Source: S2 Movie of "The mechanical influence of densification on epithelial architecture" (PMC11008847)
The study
The authors build a two-dimensional computer model of cell shape seen from the side (the apical-basal, or XZ, plane) and compare it with cultured cells. They ask how cell density, cell-substrate adhesion and cell-cell adhesion each bear on the shape of an epithelial layer.

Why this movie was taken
It is the live-cell counterpart to a simulation of two neighbouring cells on a substrate of unlimited width. MDCK cells (a dog kidney epithelial line), with no drug treatment mentioned, are put onto a collagen-coated substrate. The single panel is an XZ reconstruction from confocal stacks: horizontal is distance along the substrate, vertical is height. The caption names no stain; the methods say CellMask was added for live imaging. Signal appears dark on a light background. Frames are 10 min apart, 25 frames, so about 4 h; the time since plating at the first frame is not given. Scale bar 20 µm.

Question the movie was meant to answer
What happens over time to the side-view shape of isolated cells on a substrate, and to their contacts with the substrate and with each other?

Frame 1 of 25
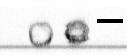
These are two single MDCK kidney epithelial cells that have settled on collagen and not yet spread, so each is still shaped mainly by its own cortex. In a suspended cell, actomyosin tension under the membrane pulls the surface toward a sphere. On collagen, integrins normally bind the matrix and actin pushes the edge outward, so adhesion gradually outcompetes cortical tension and the cell flattens. If neighbours meet, E-cadherin can join them and build a lateral face. The movie asks how this balance plays out in side view.

At present cortical tension dominates. Both cells are about 18 µm wide and nearly as tall, and the membrane stain, presumably CellMask, outlines them as rings. The left cell has begun to engage the collagen: its underside meets the substrate line over a patch narrower than its body, and its sides still curve inward toward that base. The right cell's main outline sits a few micrometres above the line, joined only by faint signal, which could be thin attachments or axial blur. Its rough, thick outline suggests membrane folds or blebs, the surplus a rounded cell could use for spreading, though a section grazing its edge would look similar. About 10 µm separates the cells, so no cell-cell junction exists yet.

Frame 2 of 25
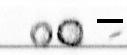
The right cell is still only loosely held, and in 10 minutes its section shifts about 5 µm toward its neighbour, narrowing the gap to about 4 µm. The left cell stays in place, so this isn't drift of the whole field. With no flattened leading edge visible, rolling or passive drift on a few weak attachments is more likely than crawling, and nothing shows that the neighbours attract each other.

The right cell now appears as a clear, nearly round ring about 20 µm across, its lowest point touching the collagen. The earlier thick, raised outline was probably in part an off-centre slice, which sits above the substrate even if the cell touches it. In a sphere of this size such a slice would lift the base by only 1–2 µm, whereas it stood about 3 µm higher than now, so the cell may also have settled onto the collagen.

Neither cell has spread. The left one keeps its narrow foot, and its slightly narrower, thicker outline may reflect a slice farther from its centre. Cortical tension therefore still dominates, and no junction has formed.

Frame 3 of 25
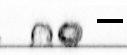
The left cell is now starting to spread, as adhesion to collagen gains on cortical tension at its base. Its contact has widened from roughly 10 to about 16 µm, as wide as its body, and its inward-curving lower sides have become nearly vertical, turning the ring into an arch with a small flare at the outer foot. Integrin binding and actin-driven protrusion at the contact edge probably drive this, while the still-rounded top, about 18 µm high, shows that the free cortex remains taut.

The right cell lags but has gained a foothold: a membrane-rich pedestal about 10 µm wide now joins its round body to the collagen where it previously touched near a point. Short protrusions or folded membrane could form it, though its hazy, thickened outline suggests a slice nearer the cell's edge, so the width is uncertain. This cell has stopped shifting sideways, consistent with firmer anchorage. The gap stays at 4–5 µm, so this early spreading needs no neighbour contact.

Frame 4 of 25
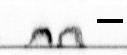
Adhesion now shapes both cells, and the right one has caught up abruptly. Its base has widened from about 10 to 21 µm, advancing 5–6 µm on each side, and its round body has become a dome with a membrane-rich foot at each edge. About 0.5 µm/min per edge would suit actin-driven protrusion stabilised by new integrin bonds, although the previous hazy slice may have understated its base.

The left cell extends a thin, sloping foot about 4 µm outward, away from its neighbour, while its inner edge stays put. Both tops have dropped from about 18 to 14–15 µm, as expected if a roughly constant volume is redistributed over a wider base. The left cell's thick, strongly stained top and inner side could hold folded membrane or be cut obliquely.

The right cell's advance has brought the facing walls within 3–4 µm, and the feet flare closer still, to perhaps 1–2 µm. Basal signal between them is already above that of bare collagen, but blur from the two bright feet could produce it, so first contact is near and no junction can be made out.

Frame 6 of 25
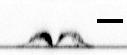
Both cells are spreading mainly away from each other, and their bases have now probably met. The right cell's outer foot has advanced about 6 µm in 20 minutes and thinned into a tapered, lamella-like edge. The left cell's faint outer foot has gained about 5 µm. Actin-driven protrusion held by new integrin bonds would explain this. Their tops sank steadily from about 14 to 10–11 µm, turning the arches into low domes, as expected if cell volume is redistributed sideways.

The inner edges moved only 1–2 µm. By the intermediate time, membrane-rich signal already bridged the bases along the collagen, and the side walls now converge to about 2 µm apart there. Thin lamellae touching or overlapping is likely, and contact could be slowing protrusion on this side, but axial blur prevents certainty. Above the base the V-shaped cleft stays open, so cadherin adhesion has not zipped up a lateral face. The left cell's thick membrane signal persists beside the cleft, still unexplained.

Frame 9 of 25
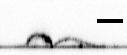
The two cells now diverge: the right cell keeps spreading while the left one stalls. The right cell's top sinks from about 11 to 6.5 µm as its outer edge advances 8–9 µm, mostly in the last 20 minutes, drawing out a long, thin lamella on the cell-free side. Actin protrusion anchored by new integrin bonds probably drives this, with the sinking dome supplying volume and membrane. Faint signal farther out could be its thin tip.

The left cell stays about 10 µm tall, and its outer wall steepens into a rounded dome, suggesting that cortical tension still holds the body up. Its thin basal lamella persists beyond that wall but gains only about 1 µm, so the edge has stalled along with the body.

The inner feet stay together, and a compact membrane-rich spot appears there, consistent with contact or overlap. The facing walls also draw together in the lowest 3 µm or so, while the cleft widens above as the right wall flattens. Any shared face is therefore very low, and axial blur alone could fill so narrow a gap. Another spot grows inside the right cell where dome meets lamella, perhaps internalised dye or folded basal membrane.

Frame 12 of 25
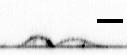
The left cell's stall was only a pause: adhesion again outweighs cortical tension, and it resumes flattening. Over 30 minutes its base widens from about 20 to 25 µm and its top drops from about 10 to 8 µm. The steep outer wall relaxes into a slope as that edge advances 2–3 µm, and most of the height is lost in the last 10 minutes, while the thin lamella beyond it stays put.

Its thick membrane signal weakens by about a third, retreats from the crown and gathers low beside its neighbour. Folded surface being drawn down and used up would fit, but so would a moving internal membrane pool.

The right cell is now slowing, perhaps because its lamella and cortex approach tension balance. Its outer tip gains only about 2 µm and its top sinks less than 1 µm. Its dome and basal spot shift outward together, so the spot probably belongs to the cell.

The feet still meet, but the walls just above them part again to 2–3 µm, so the close approach did not become a lateral face. Meanwhile a second thin basal sheet enters the field and advances a few micrometres toward the left cell's outer edge, leaving 7–8 µm of bare collagen. It is probably the lamella of another cell outside the view.

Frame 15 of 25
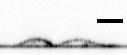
Both cells now share a low, flattened form, with adhesion-driven spreading well ahead of cortical rounding. The left cell's top sinks from about 8 to 5.5 µm, much of it in the first 10 minutes, just when its thin outer lamella steps forward 2–3 µm. Its dome slope follows by about 2 µm in the last 10. Renewed spreading at the base therefore fits the sinking, though cortical relaxation or flow out of this slice could contribute. Its membrane-rich inner side thins and flattens, supporting the idea that folded surface is being used up.

The right cell's slowing was also only a pause. Its outer lamella gains about 9 µm, fastest in the first 10 minutes as it spreads over the faint basal patch ahead of it, yet its top barely sinks. Its inner wall retreats about 3 µm and its dome shifts outward, so it is partly translocating rather than just spreading. Contact could be biasing protrusion toward its free side, but ordinary polarisation would look similar. Its basal spot fades and breaks up.

The domes stand farther apart, joined at most by thin basal membrane, so no lateral face is forming. On its other side the left cell's lamella has nearly reached the incoming sheet, so that edge is ceasing to be free.

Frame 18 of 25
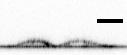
Both cells are now close to a flattened balance, in which adhesion still wins but each further gain is small. Both crowns settle from about 5 to just over 4 µm, and the right cell's outer lamella gains nothing clear, so its translocation has paused. Cortical tension, or a nucleus resisting compression, probably slows further flattening, though heights this small are near the axial resolution limit.

The left cell's outer lamella meets the sheet coming in from outside the view: the bare collagen between them disappears, and a membrane-rich spot marks the place. This resembles the earlier meeting with its right-hand neighbour, so the left cell is probably now flanked on both sides and is no longer a free-edged cell, although the second neighbour's body is never seen.

The left cell's dense membrane pool bunches into a compact body, then stretches along the inner slope again, ending 1–2 µm farther from its neighbour. It had shrunk while the cell flattened and now stays nearly constant as flattening slows, which suits folded surface partly used up as well as dye held in endosomes.

The right-hand cell's feet still meet the left cell's at the same place beneath a wide cleft, so no lateral face is growing.

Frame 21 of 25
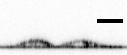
Spreading has nearly stopped in the cell bodies, and the main remaining advance is the right cell's lamella. Both crowns stay about 4–5 µm high, with differences too small to call real at this axial resolution, so cortex and nucleus now seem to balance the pull of adhesion. On its free side, though, the right cell's membrane-rich basal sheet extends about 4 µm in steps, reversing the pause I noted last time. Actin protrusion on new integrin bonds probably continues there without requiring the body to sink further. The sheet looks fainter at the end, but so does the base under both cells, so this is not evidence that it thins.

Inside that cell's outer flank, membrane signal appears first near the foot of the dome and at basal spots, then builds into a column reaching almost to the crown. Internalised dye in endosomes gathering beside the nucleus would fit, and resembles the left cell's persistent pool, but a ruffle or fold entering the slice is possible.

Where the feet meet, membrane signal brightens by about a fifth over 20 minutes and then falls back. A passing ruffle or overlap would fit; a growing contact would not. The cleft stays open, with no lateral face.

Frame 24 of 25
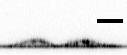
Both cell bodies hold their flattened shape while the membrane inside them is rearranged. The crowns stay about 4–5 µm high and the right cell's lamella gains nothing clear, so its recent advance has paused. The left cell's outer slope lengthens, shortens and lengthens again by 1–2 µm, which suggests a fluctuating edge rather than steady spreading. Adhesion, cortical tension and probably nuclear stiffness remain near balance.

In the right cell, the membrane-rich column lifts off the base, gathers under the crown and ends as two compact bodies, while signal fills the inner flank and the clear interior shrinks. Internalised dye in endosomes clustering near the nucleus fits this better than a surface fold, though a shifting nucleus or slice could contribute. The left cell's pool spreads from the inner slope toward the crown and weakens slightly. Because the cell is no longer spreading, this looks more like internal membrane moving than surface being used up.

Where the feet meet, the sheet keeps its thickness, and its signal recovers only as the base does elsewhere. Nothing shows growing overlap, the cleft stays open and no lateral face forms.

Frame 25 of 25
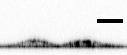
Over the last 10 minutes the right cell rearranges its interior again without changing its overall shape. A thin membrane-rich column in its inner flank thickens in place from about 1 to 3 µm, and the two bodies under the crown become a broad mass reaching the base on the outer side. Labelled endosomes gathering around a pale region would fit. That region is only about 3 µm wide, so it could be just a nucleus's margin, and such fast change could also reflect a shifting slice. The left cell's pool breaks into scattered spots.

Both crowns stay near 5 µm, so adhesion and cortical tension remain near balance. The right cell's lamella and the thin sheet where the feet meet keep the same reach, thickness and overall signal, so the internal rearrangement is not accompanied by any change at the cell edges or at the contact.

Over 4 h, these cells flattened from about 18 µm tall spheres into low domes, touching at most through thin feet, without building a lateral face.

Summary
Spreading reflects a contest between cortical tension, which rounds a cell, and integrin adhesion with actin protrusion, which probably pull it flat against collagen. At 0 min tension dominates: both cells are separate, nearly spherical and about 18 µm tall. The left cell widens its foothold by 20 min, and the right cell catches up by 30 min, when both are 14–15 µm domes. By about 50 min their inner feet probably meet, while protrusion proceeds mainly on the outer sides. At 80 min the right cell is down to 6.5 µm, with a long lamella, while the left cell stalls near 10 µm. Around 60–80 min the facing walls draw together in their lowest 3 µm, but they part again by 100 min. The left cell resumes by 110 min and reaches about 5.5 µm at 140 min. From about 90 min another basal sheet, probably a third cell's lamella, enters the field and meets the left cell's outer edge at about 150–160 min. From about 170 min both crowns stay near 4–6 µm, suggesting that adhesion, cortical tension and perhaps nuclear stiffness balance. Until 240 min, change is mostly intermittent lamella movement and redistribution of internal membrane. No tall lateral face forms.

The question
The movie answers the substrate part clearly for these two cells: they turn from spheres on narrow contacts (frame 1) into domes (frame 4), then low, broad profiles (frames 12–18) that persist to frame 25. It answers the neighbour part only partly. Thin feet probably touch from about frame 6, but the cleft above stays open, so substrate spreading outruns any growth of lateral contact. The paper's two-cell simulation likewise ends as domes meeting at their feet under an open cleft. Axial blur cannot separate touching from overlap, and no cadherin marker shows whether a junction exists. The pair is probably not isolated throughout, given the third sheet. The movie does not test causes, since neither adhesion nor tension was altered, and one pair cannot show how typical this is.

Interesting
1. Spreading is biased away from the neighbour: between frames 4 and 18 the right cell's outer edge advances over 20 µm while its inner foot barely moves, although its base had just widened about equally on both sides (frames 3–4). Contact inhibition or ordinary polarity could explain this. In rat liver epithelial cells, contact stops protrusion at the junction within 15–20 min but also slows the free edges [PMC2779654], so contact could quiet the inner foot without driving the outer one. The asymmetry is clear, its cause uncertain. Compare solitary cells and E-cadherin-depleted pairs while imaging Rac activity.

2. Membrane-rich pools persist and regroup, in the left cell from frame 4 and in the right cell from frame 21. The left pool loses about half its signal while that cell flattens (frames 9–15), then stays nearly constant, so unfolding surface may explain the loss and endocytosed dye the remainder. That is a moderate-confidence guess, because the brightest signal is clipped and slice shifts remain possible. Rab5, Rab11 and nuclear markers, or blocking endocytosis, would test it.

3. Each dome's section area falls by half to two-thirds, depending on where its blurred wall is drawn, and its crown falls to about a quarter of its starting height. In the two-cell simulation the section shrinks only about 3% and the crown stops at nearly 60%. The real cells probably send volume out of the plane, which a two-dimensional model cannot. Water loss is a weaker candidate, since spreading HeLa cells lose only about 5% of their volume on average [PMC9090331]. I am fairly sure of the drop, less of its size. Full-stack volume measurements with a cytoplasmic dye would decide.

